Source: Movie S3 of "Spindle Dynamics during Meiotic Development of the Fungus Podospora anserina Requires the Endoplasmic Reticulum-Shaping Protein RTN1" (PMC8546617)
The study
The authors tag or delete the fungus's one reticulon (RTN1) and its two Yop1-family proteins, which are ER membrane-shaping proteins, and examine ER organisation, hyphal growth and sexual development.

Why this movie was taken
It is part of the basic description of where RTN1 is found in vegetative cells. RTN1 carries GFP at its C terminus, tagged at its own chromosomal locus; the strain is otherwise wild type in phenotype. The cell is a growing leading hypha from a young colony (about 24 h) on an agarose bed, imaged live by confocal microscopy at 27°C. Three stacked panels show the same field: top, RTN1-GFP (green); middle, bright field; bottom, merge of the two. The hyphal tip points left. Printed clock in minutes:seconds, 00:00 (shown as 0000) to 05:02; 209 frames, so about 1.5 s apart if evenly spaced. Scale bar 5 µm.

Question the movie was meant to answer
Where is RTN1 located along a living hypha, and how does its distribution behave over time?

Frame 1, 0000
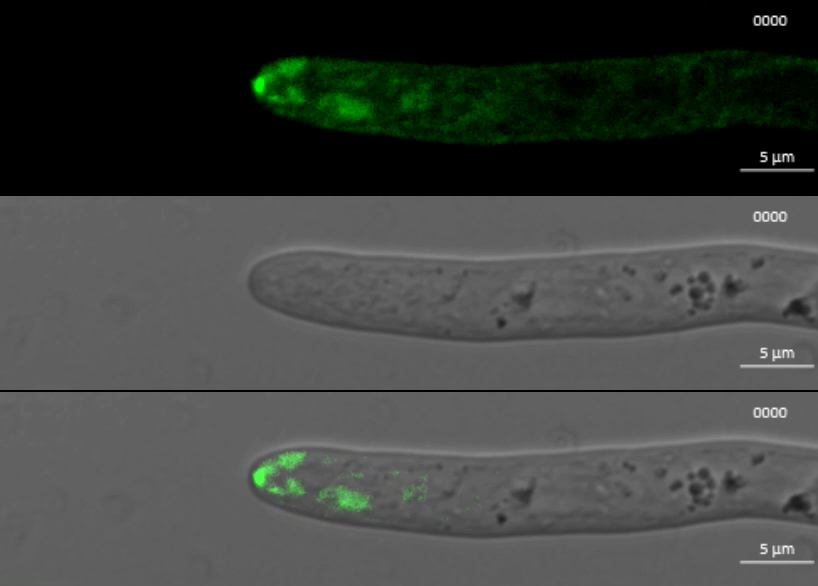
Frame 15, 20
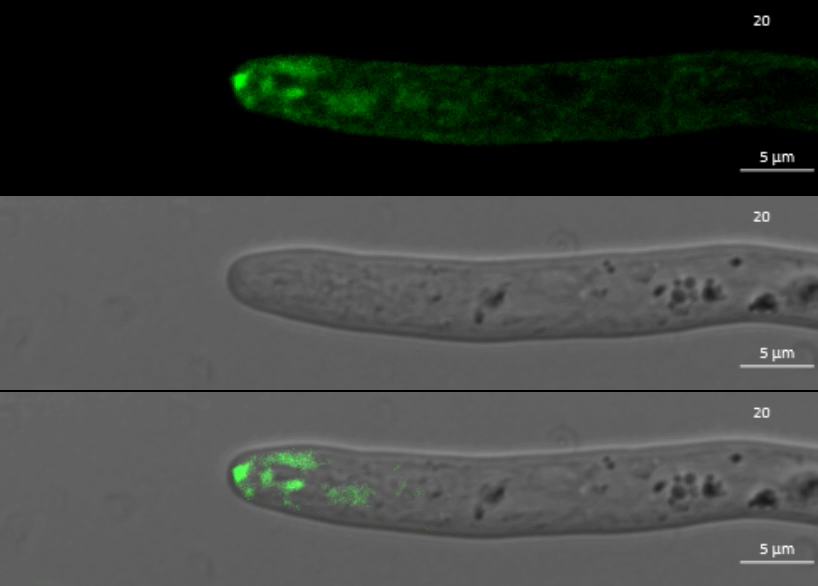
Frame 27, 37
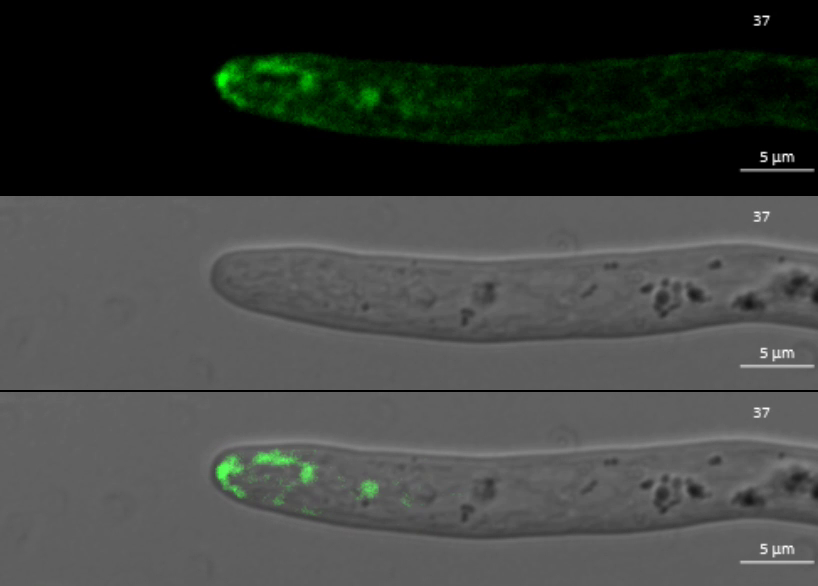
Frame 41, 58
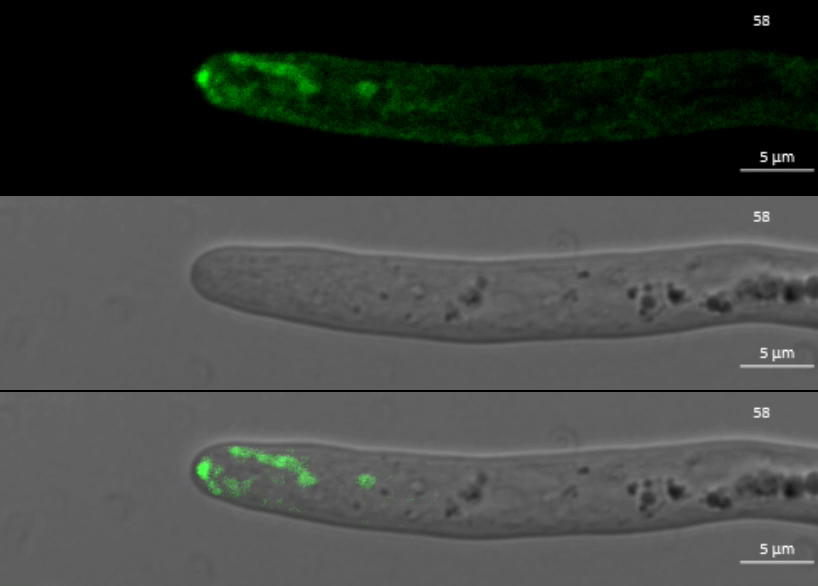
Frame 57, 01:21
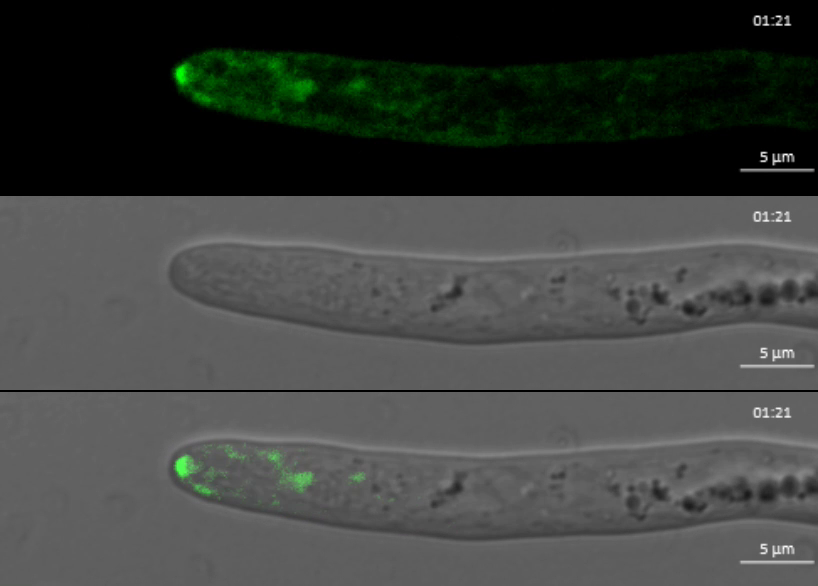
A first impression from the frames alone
The ER-shaping protein RTN1 keeps a persistent, compact maximum at the very pole of the growing tip. Seen: a compact RTN1-GFP spot stays at the apical pole in every sampled frame while the tip advances about 15 µm. It is always far brighter than the distal network. Known: the Spitzenkörper is a vesicle and cytoskeleton assembly, and in Aspergillus nidulans Sec63-marked ER strands are excluded from the apical dome (cited in the notes). Inference: either a special reticulon-rich ER tubule cluster reaches the growth site, or RTN1 sits on non-ER curved membranes or vesicles there. The companion FM4-64 movie places the spot close to the Spitzenkörper, but the membrane identity is unresolved.

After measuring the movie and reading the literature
Membrane-bending protein sits at the fungal tip organiser
In this growing fungal thread a protein that bends internal cell membranes stays concentrated in a small spot at the very tip; the source paper already reports this and places the spot in the core of the Spitzenkörper, the body that directs tip growth.

Nothing here tests which membrane carries the spot: that needs an ER luminal marker beside RTN1 and electron microscopy, and neither is available.

Fungal hyphae extend only at their tips, where the Spitzenkörper gathers vesicles before they fuse with the surface. The first reader noticed that RTN1, an ER membrane-bending protein, forms a compact spot at the pole of the growing tip. It is real. In this hypha it is the brightest structure in 209 of 209 frames, at least 1.29 times anything else and about twelve times the distal network. Its peak lies 0.49 µm behind the bright-field edge and it follows 15.8 µm of growth, of which background drift explains almost none. The centre is clipped, so its true contrast is higher and its size uncertain.

The spot appears in all three hyphae of the other two RTN1 movies, but not always. In Movie S4 it is the brightest structure in only 137 of 209 frames; it fades around a growth stall and returns where growth resumes. It lies within 0.5 µm of the FM4-64-stained Spitzenkörper in 184 of 209 frames, and the two fade, move and return together. In Movie S5, GFP on the other end of RTN1 gives the same spot. In one YOP2 hypha the apex is brightest in 2 of 10 sampled frames, with no lasting punctum. ER-GFP stills show patches without a dominant point, but ER-GFP and RTN1 are not compared side by side.

The best explanation is RTN1 in the Spitzenkörper, probably its core. The source paper says so, citing this movie for the punctum, and shows it in Figs 3A and 4 and Fig S3. It suggests microvesicles. A later Podospora paper reports RTN1-marked strands leaving the Spitzenkörper and seemingly joining the ER, nature still open. The reader's hesitation between ER tubules and other membranes is therefore fair but already in print. Aspergillus Sec63-marked ER is kept out of the dome; Neurospora CSE-8, which serves ER exit, also sits in the Spitzenkörper core.

A leftover is timing. In the single S4 stall the tip nearly stops about a minute before the spots dim, and RTN1 returns about 8 s after FM4-64. One event, with clipping and bleaching, is too little to build on.

Verdict: observation confirmed in this hypha, interpretation partly supported, already in the source paper, low interest.

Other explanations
1. Vesicle or precursor membranes versus a reticulon-rich ER tubule cluster, both at the Spitzenkörper: not separable at this resolution. My estimate is 55% vesicles or precursors, 30% ER tubules, 15% other. For vesicles: core position. For ER: RTN1 is an ER protein and strands seem to rejoin the ER.
2. Ordinary ER bunched at the apex: about 10%. ER-GFP stills (Fig 1A, Fig 6A) and YOP2 (Fig 2A, S2) show apical patches without a dominant polar point. Against this dismissal: YOP2's apex was the brightest region in 2 of 10 sampled frames, and no side-by-side ER-GFP/RTN1 image exists here.
3. Tag artefact: under 5%. Both tag ends give the spot and both fusions support near-normal ascospore formation. Untagged or free-GFP controls were not available.
4. Bleaching, focus, drift or display artefact: under 2% for existence; clipping does affect size and contrast.
5. FM4-64 bleed-through: the caption and paper give no FM4-64 staining for this movie, so it cannot explain the spot here.

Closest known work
PMC8546617 (source, opened): same result and same movie; nothing in the stated finding is left as new.
PMC12427119 (opened): Podospora, 2025. Same RTN1-GFP Spitzenkörper signal in wild type; adds more signal without YOP1 and RTN1 strands and membrane flow leaving the Spitzenkörper. It goes further than this finding on membrane origin.
PMC3691152 (passages opened): Aspergillus nidulans Sec63-GFP ER strands excluded from the apical dome. Different marker and species.
PMC11803449 (passages opened): Neurospora CSE-8, needed for a chitin synthase to leave the ER, concentrated at the Spitzenkörper core. Similar position, not a reticulon.
Left over: only the timing of loss and return in one stall (see novel case).

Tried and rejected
Spot signal against speed in S3: Spearman -0.51 overall but detrended r = +0.24; clipping and slow trends make this uninformative, so no speed relation is claimed. RTN1 lag behind FM4-64 depends on the window: 1 frame during loss, 5-6 during return, 3-4 overall; no general lag claimed. Apex brightest failed in 72 of 209 S4 frames. YOP2 apex brightest in 2 of 10 sampled frames. The first tip finder on S5 segment 1 tracked noise and scored the apex brightest in only 48%, and the bright-field tip finder failed; replaced by a brightest-point test, 209 of 211 at the leading edge and 199 of 211 above 1.3x the next structure, minimum 1.005x. S5 segment 2: apex brightest in 70% of 194 frames, mostly clipped ties. The a check drift jump was a false match, corrected in a check.

